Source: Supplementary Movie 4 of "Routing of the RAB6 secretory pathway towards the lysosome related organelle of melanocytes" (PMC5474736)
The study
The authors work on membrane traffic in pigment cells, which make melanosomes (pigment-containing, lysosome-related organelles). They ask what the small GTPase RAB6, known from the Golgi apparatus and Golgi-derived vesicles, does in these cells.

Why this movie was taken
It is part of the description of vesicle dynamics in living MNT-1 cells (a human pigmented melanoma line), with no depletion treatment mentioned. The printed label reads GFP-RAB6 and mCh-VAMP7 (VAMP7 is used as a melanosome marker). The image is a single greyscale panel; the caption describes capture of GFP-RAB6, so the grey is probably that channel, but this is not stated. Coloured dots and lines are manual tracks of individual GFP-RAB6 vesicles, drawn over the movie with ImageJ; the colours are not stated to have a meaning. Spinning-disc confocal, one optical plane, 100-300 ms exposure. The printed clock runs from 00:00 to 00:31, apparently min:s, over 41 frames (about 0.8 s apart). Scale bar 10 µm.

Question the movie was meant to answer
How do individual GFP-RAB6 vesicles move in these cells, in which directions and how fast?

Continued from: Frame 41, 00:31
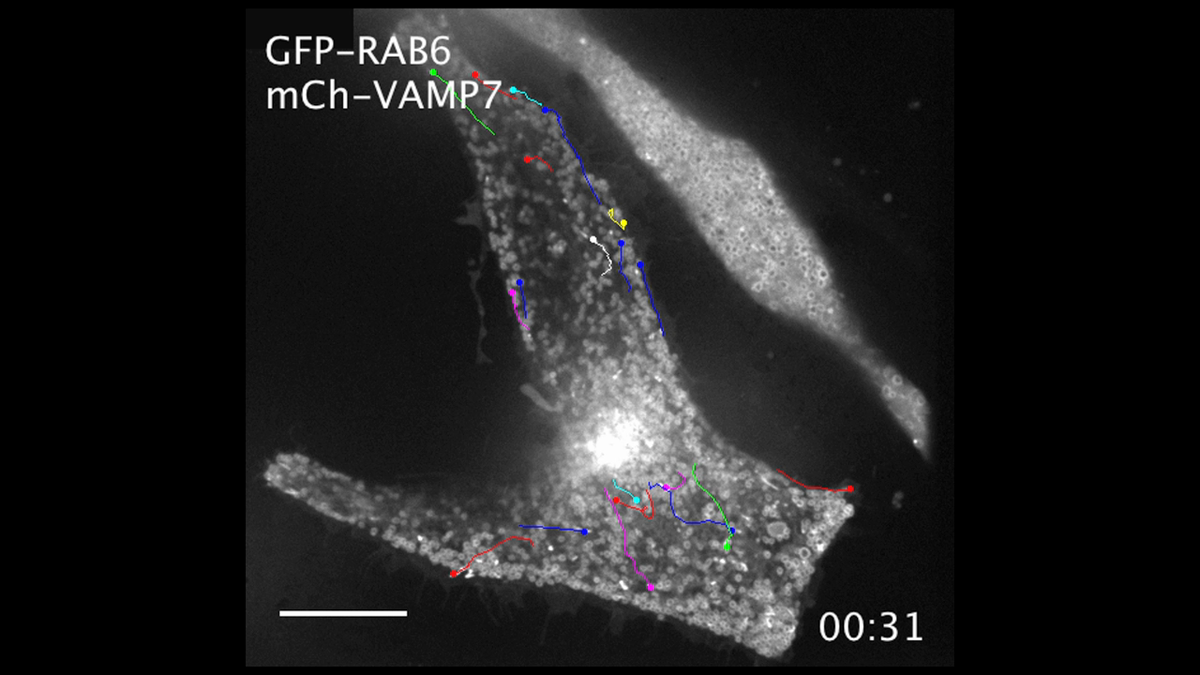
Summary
RAB6 marks carriers that leave the Golgi and are probably pulled along microtubules by kinesin and dynein, although neither tracks nor motors are labelled. At 00:00, bright puncta already lie far from the juxtanuclear mass, the likely Golgi. By 00:03, most tracked carriers run outward and directly, the fastest at about 2 µm/s. By 00:07, reversals, pauses and sharp bends show that traffic is two-way and intermittent. From 00:11 to 00:17, carriers follow one another along shared routes, and idling vesicles near the Golgi start directed runs. By 00:21, several gather at the lateral tip and lobe margins. At 00:25, one carrier makes a sustained inward run of about 6 µm. From 00:29 to 00:31, many creep or stall while others accelerate or skirt the Golgi. Throughout, the rings, probably melanosomes, stay largely in place. Several tracks end at the margins, but no fusion is resolved, and some bright spots outlast the tracks.

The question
Tracked RAB6 vesicles move mainly from the Golgi toward the periphery: about three-quarters of the moving steps are outward and about a fifth inward, the rest tangential. Runs are typically 0.6–2 µm/s, with rare single-interval bursts near 4 µm/s that may be linking errors; more than half of all steps are pauses or creeping, which lowers the average. In HeLa cells, Rab6 vesicle runs average about 1.2 and 1.7 µm/s for two populations (PMC7710357), a similar range. Outward runs are clear at 00:03 and 00:17, reversals at 00:07, a long inward run at 00:25, and Golgi-skirting paths at 00:31.

The movie answers this partly: clearly for the chosen vesicles, less so for the population. Tracks were hand-picked and many are short, only one plane is seen, the signal dims until about 00:20 and then partly recovers, and 0.8 s sampling hides brief events. It does not show which motors act or whether arrivals fuse or dock.

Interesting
1. Several carriers reuse the same paths and converge on the lobe's outer corner and the lateral tip. This could mean preferred microtubules and delivery sites. Moderately sure about reuse, unsure about delivery. Test with labelled microtubules and a pH-sensitive secretory cargo viewed by TIRF.

2. Carriers linger or slide along the margin, and one travels about 14 µm inward and along the edge. Arrival may therefore not commit a vesicle to fusion; it may search for a docking site, or be a recycling carrier. Fairly sure of the movement, unsure of its meaning. Test with photoactivated Golgi cargo and inhibition of docking factors or dynein.

3. Carriers stall among nearly stationary rings, at the margin and deep in the cytoplasm. Some may be docking at melanosomes to deliver cargo: the authors' companion two-colour movies are described as showing RAB6 vesicles immobilized at VAMP7-positive melanosomes. In this movie the rings are so dense that chance contact is likely, and one grey channel cannot identify them. Plausible, not shown here. Test by comparing two-channel stall positions with randomized ones, and by following melanosomal cargo after RAB6 depletion.

